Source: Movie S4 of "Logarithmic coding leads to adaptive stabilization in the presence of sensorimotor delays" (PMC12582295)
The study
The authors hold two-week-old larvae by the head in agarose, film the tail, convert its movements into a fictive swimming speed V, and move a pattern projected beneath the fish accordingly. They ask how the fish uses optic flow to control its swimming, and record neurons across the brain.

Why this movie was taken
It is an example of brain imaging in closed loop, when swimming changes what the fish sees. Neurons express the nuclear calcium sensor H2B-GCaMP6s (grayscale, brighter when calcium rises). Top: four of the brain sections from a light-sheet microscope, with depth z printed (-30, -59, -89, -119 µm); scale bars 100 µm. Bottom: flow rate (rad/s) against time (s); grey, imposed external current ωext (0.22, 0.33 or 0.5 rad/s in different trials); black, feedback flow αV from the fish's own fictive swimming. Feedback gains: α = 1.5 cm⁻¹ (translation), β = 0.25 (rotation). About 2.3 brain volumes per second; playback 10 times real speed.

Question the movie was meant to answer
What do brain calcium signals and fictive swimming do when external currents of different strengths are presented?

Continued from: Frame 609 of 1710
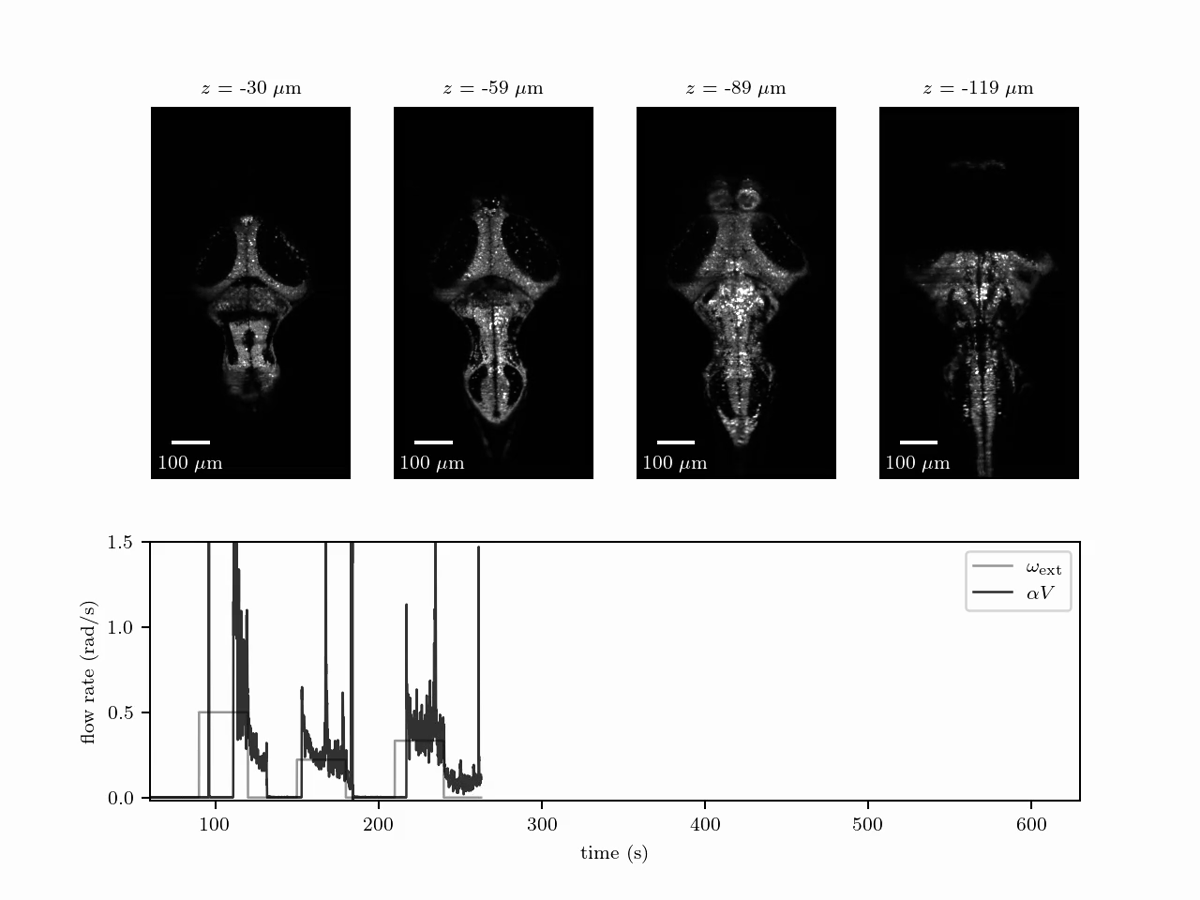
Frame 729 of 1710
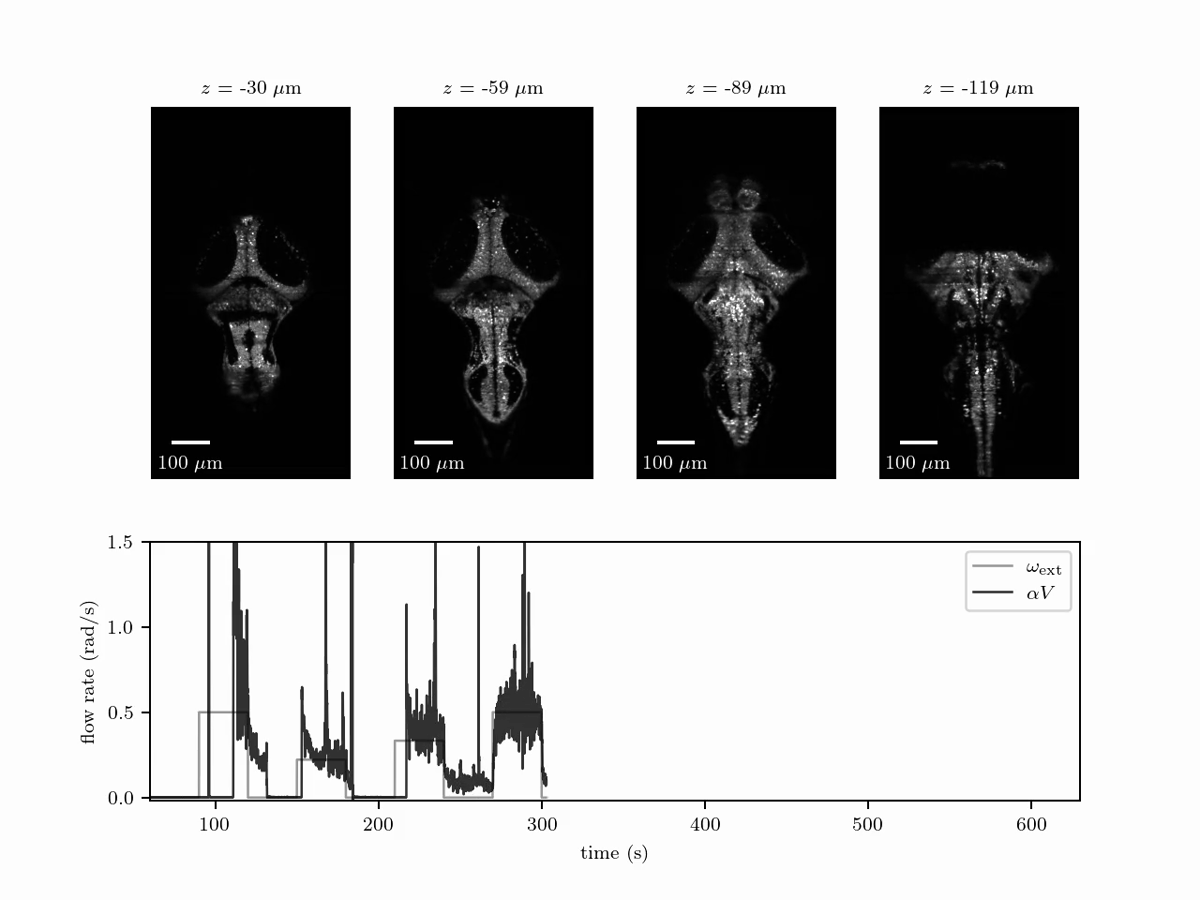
The fish meets the strong current again, but because it is already swimming it only has to speed up. αV climbs from about 0.1 to around 0.5 rad/s within a few seconds of the 270 s step, then fluctuates around cancellation. The first 0.5 trial, from rest, took about 20 s to produce sustained swimming and overshot strongly. Initiating a swim and setting its speed are therefore probably separable processes, with long latency and overshoot belonging mainly to initiation. Across trials, sustained speed now scales with current.

The lateral midbrain, so strongly driven by the first 0.5 current, barely responds this time, presumably because swimming cancels the drift almost at once; only midline cells at the front of the deepest section brighten. These neurons therefore seem to report residual flow rather than the imposed current. The midbrain-hindbrain group (-89 µm) dims during cancellation.

Brief bursts at about 288-292 s do not reset the speed. When drift ends at 300 s, αV falls to about 0.1 in roughly 3 s without stopping.

The one-sided column (-59 µm) fades by about 275 s, brightens again near 281 s without an off-scale burst, and then gives way to its counterpart on the other side near 296 s. Such switching suggests a slowly alternating left-right state rather than a response to single movements. Anterior hindbrain neurons, more on one side, brighten during fast swimming and start to dim after the current, possibly reflecting motor drive.

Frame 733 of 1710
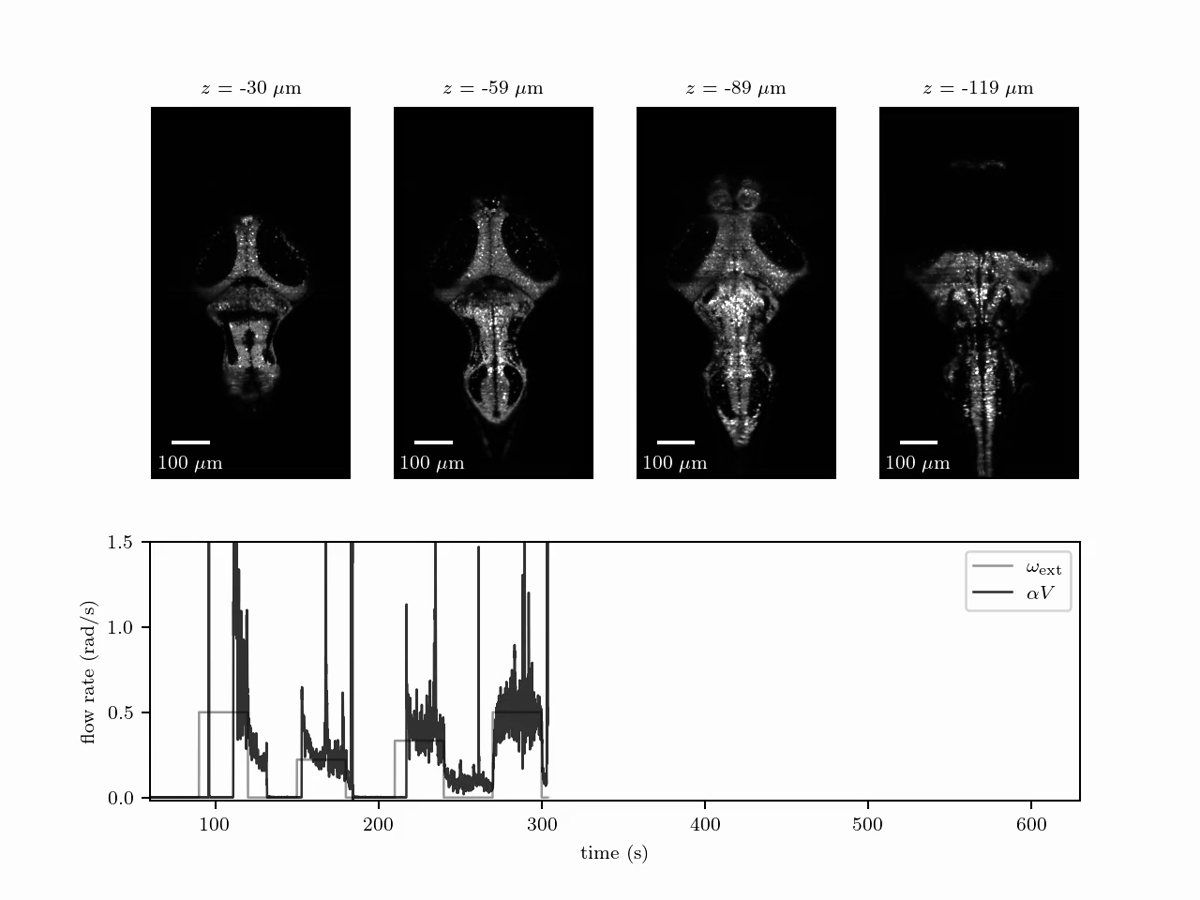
The fish breaks out of its slow, post-current swimming with another vigorous burst, and hindbrain neurons respond within about a second, mainly on one side. αV shoots from about 0.1 rad/s past the plot limit near 303-304 s, with ωext already at zero, so the movement cannot be correcting an imposed drift.

On the side that led at 261 s, neurons beside the midline brighten in the mid-hindbrain (-59 µm) and in the column toward the spinal cord (-119 µm), where they rise several times more than their counterparts; midline neurons at -89 µm brighten too. This resembles a stronger version of the 261 s event, not the bilateral flare of 184 s, and the paired deep spots stay dim although αV goes off scale. A strong asymmetric movement such as a turn is therefore more likely than a struggle. Tectal cells and one side of the lateral midbrain also begin to brighten, as expected when the fish's own speed sweeps the scene backward.

Both large bursts followed current offset by about 4 s, so the backward flow from continued swimming may promote them. It is not sufficient, since no burst followed the 120 s offset. Whether the slow swim survives is not yet clear.

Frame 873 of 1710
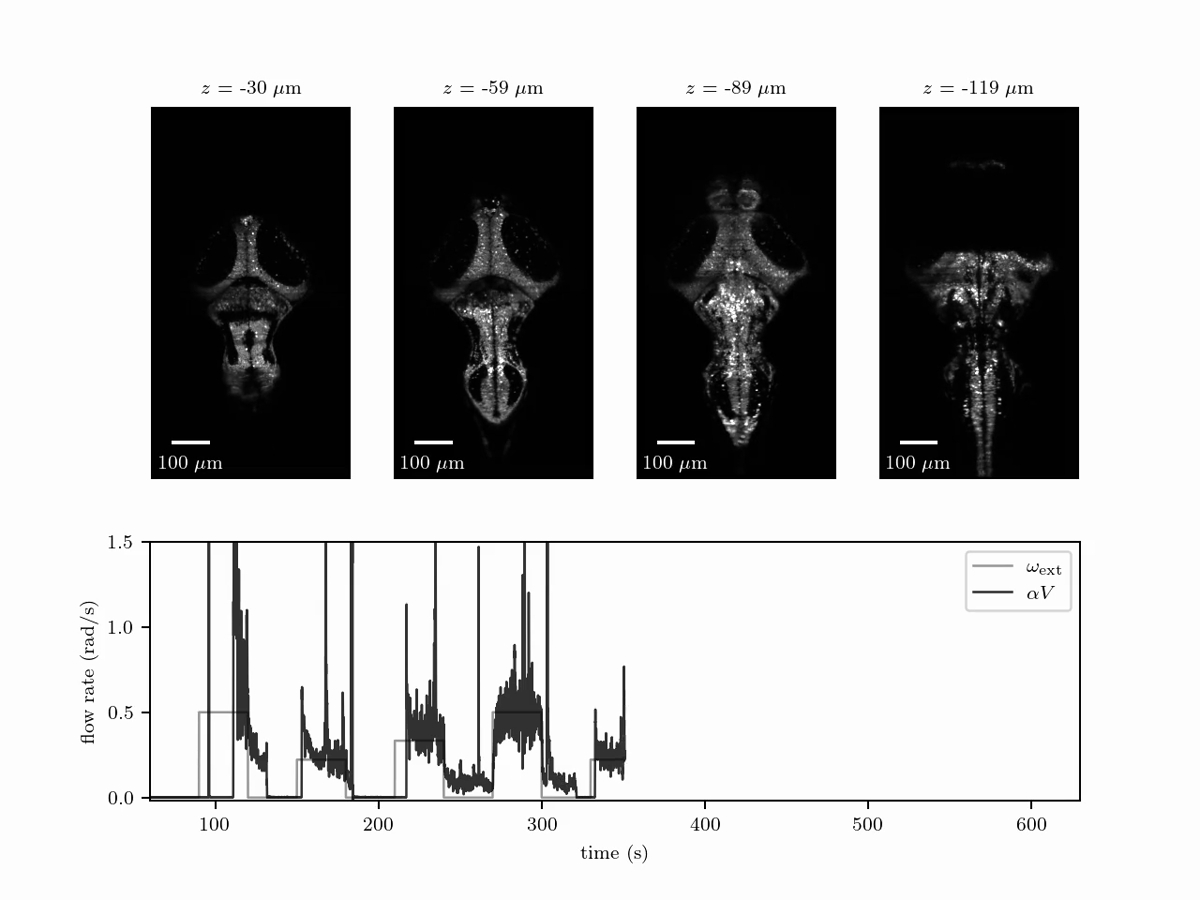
The slow swim survived the burst at 303-304 s: αV returned to about 0.1 rad/s and persisted until roughly 321 s, so a vigorous movement need not reset the underlying drive. The fish then rested. When the weak current (0.22) returned at 330 s, it started within about 3 s, overshot to 0.5 and settled near 0.25, close to its first weak trial. The repeat strengthens the link between sustained speed and current, and starting from rest again gives an overshoot.

During rest, neurons in the lateral anterior hindbrain (-59 µm) and posterior part of the -30 µm section brighten while the deep caudal columns dim; both changes reverse with swimming. Because flow was then zero and this brightness was weaker just before the stop, termination or rest signals now seem likelier than reversed flow or slow decay.

Near a 350 s burst reaching only about 0.77, anterior hindbrain neurons brighten and paired deep spots (-119 µm) stand out. If these are the earlier pair, peak speed alone does not set their recruitment.

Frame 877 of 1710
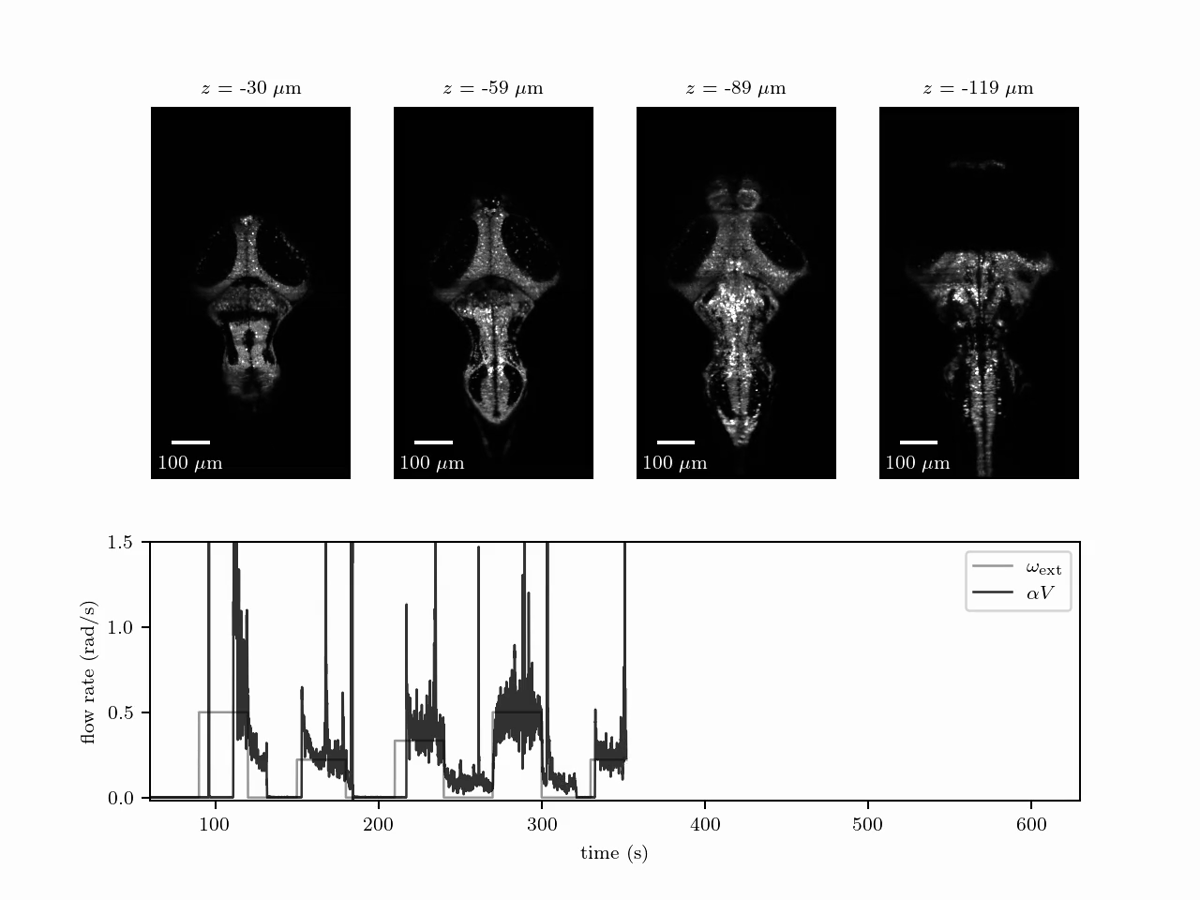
The burst that was beginning in the previous frame becomes a full off-scale movement. αV climbs from 0.77 past 1.5 rad/s near 351 s, then falls back toward the cruising range within about a second. The 0.22 current never changed and αV already nearly cancelled it, so the drift did not call for this acceleration; it was probably a separate motor command added to the slow speed drive. Whether that drive persists needs a longer look.

Hindbrain neurons near the midline brighten modestly at -89 µm, and the anterior hindbrain (-59 µm) and deep caudal columns (-119 µm) are brighter on one side, opposite to the side that led at 261 and 303 s, while tectal regions barely change. This fits premotor recruitment, perhaps with a turning component toward the other side, though movement feedback and the brief flow reversal overlap with it.

The paired deep spots, which stood out as the burst began, are already fading, about as fast as after the 96 and 184 s bursts, and the surrounding tissue stays in place, so this is probably a real, brief calcium signal. They joined this burst but not the off-scale one at 303 s, so the kind of movement, rather than its peak speed, may decide their recruitment.

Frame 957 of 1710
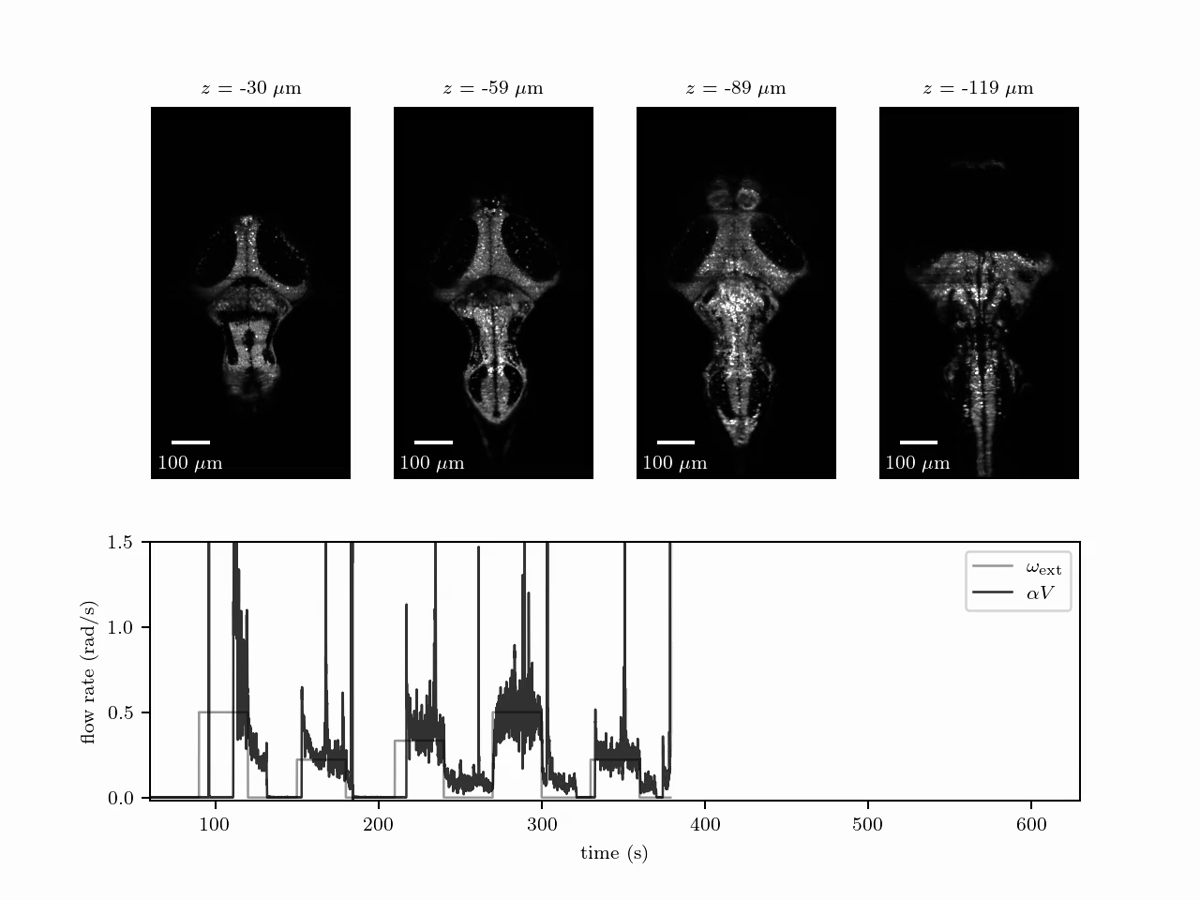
The fish now starts swimming with no current to oppose, showing that it can generate locomotor drive internally. The weak-current swim outlasted the 351 s burst: αV stayed near 0.22 rad/s until ωext ended at 360 s, fell below 0.1 within seconds and reached zero near 370 s. After about 4 s of rest in still surroundings, αV jumped to roughly 0.35, dropped toward 0.1, then went off scale near 378 s. The initial peak without drift suggests that overshoot belongs to swim initiation itself. This burst came 18 s after offset, weakening the earlier idea that post-current backward flow promotes such bursts.

During the brief rest, neurons in the posterior -30 µm section and lateral anterior hindbrain (-59 µm) brightened while deep caudal columns dimmed; both changes reversed with renewed swimming and the burst. This repeat, with no imposed drift, strengthens the link to rest or termination, although these cells might instead help prepare the next swim.

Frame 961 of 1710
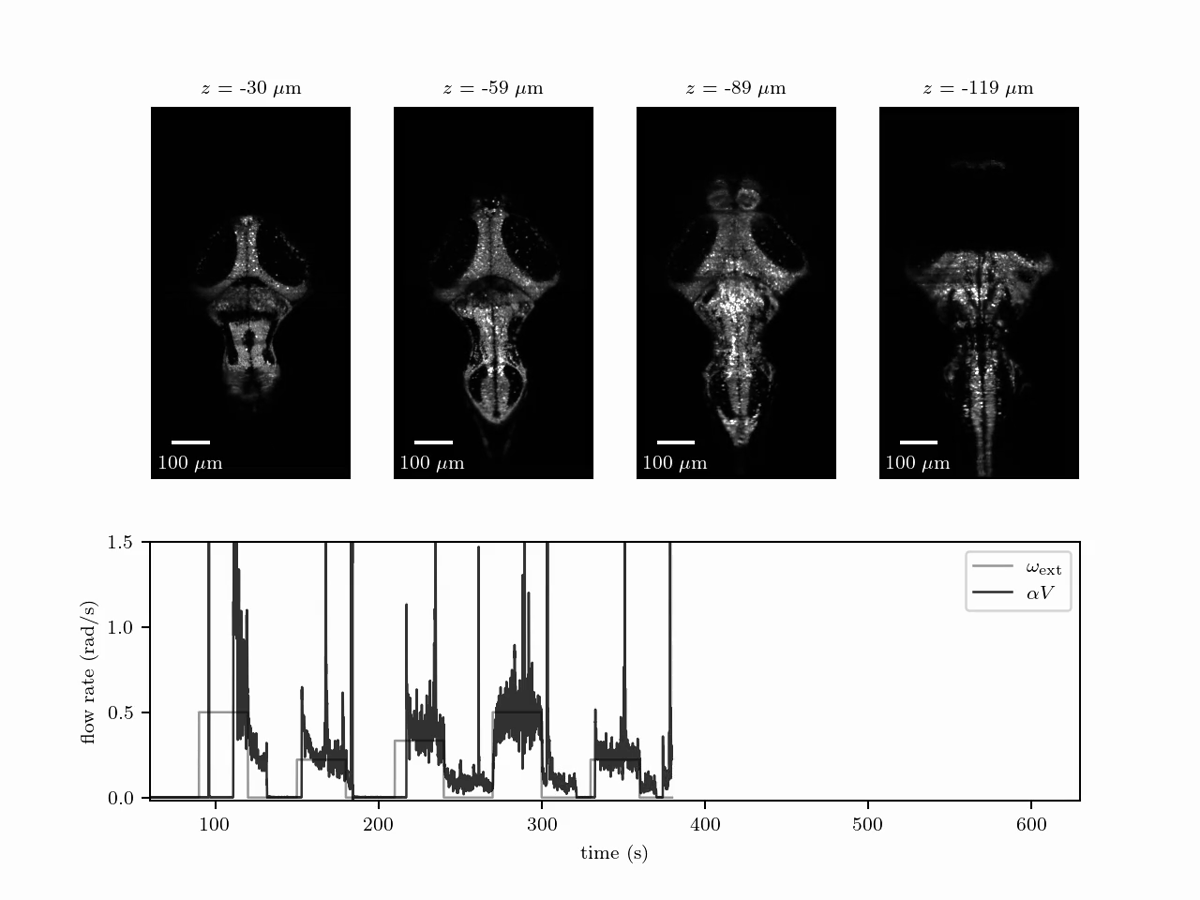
The fish keeps swimming after the vigorous burst, still with no current to oppose. αV falls from beyond the plot limit near 378 s, but over the next second or so it stays above zero and fluctuates up to about 0.5 rad/s while ωext remains at zero. The burst therefore did not immediately end this internally started swim, as after several earlier bursts. The swimming moves the scene backward without cancelling any drift, so visual feedback would be expected to slow it; whether it settles near 0.1 rad/s again needs a longer view.

The visual midbrain now reacts to that self-made flow: tectal cells near the midline and the lateral midbrain, more on one side, brighten a second or two after the burst, when ωext cannot be the cause. The forebrain barely changes.

Hindbrain neurons beside the midline (-89 µm) and caudal cells (-119 µm) stay bright mainly on one side, the same side as at 350 s. This probably reflects premotor recruitment, perhaps with a turning component, although movement feedback overlaps with it. The slow nuclear sensor may still be reporting the burst, so this brightness cannot yet be assigned to the continuing swim.

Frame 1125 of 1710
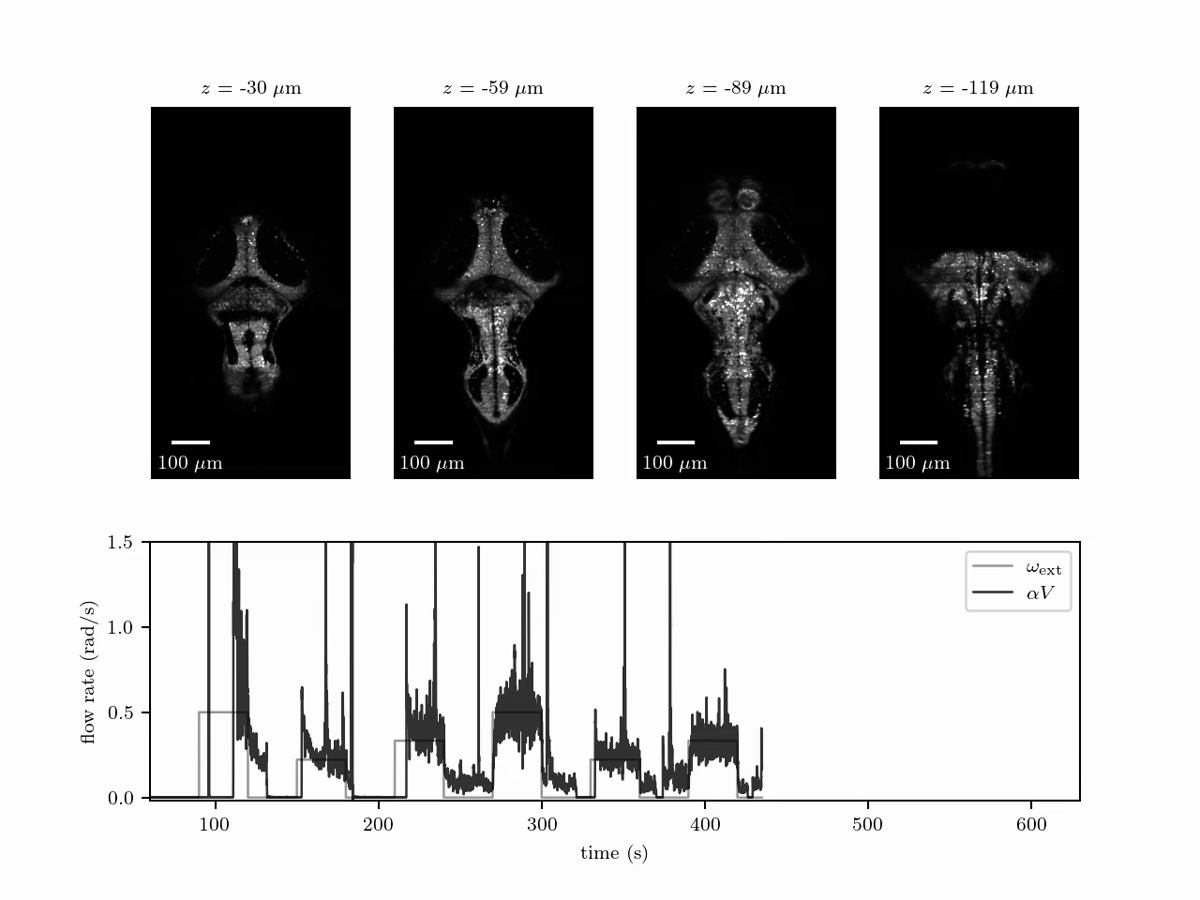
The fish speeds up from slow swimming to match the returning 0.33 rad/s current. After the 378 s burst, αV settles near 0.1 rad/s, then climbs within a few seconds of the 390 s step and fluctuates around cancellation. From rest, the same current brought a 7 s delay and a peak of 1.1, so this repeat supports separating swim initiation from speed control. As at 270 s, the lateral midbrain shows no onset response when the fish is already swimming, consistent with a residual-flow signal. After the current ends at 420 s, the fish slows, pauses briefly near 427 s and restarts in still surroundings near 429 s. That restart begins near 0.1, so an initial overshoot is not obligatory; αV then jumps to 0.4 in the last second, perhaps the start of a separate movement.

The midline hindbrain activity (-89 µm) dims while swimming continues, tying much of it to the burst. The paired deep spots (-119 µm) flash as swimming restarts, although speed is low. Neurons in the posterior -30 µm section and lateral anterior hindbrain (-59 µm) peak during the pause and fall back within about 5 s of the restart, as expected of a rest signal with slow decay. Meanwhile a column on one side of the anterior hindbrain midline (-59 µm) brightens from about 423 s, through slowing, pause and restart.

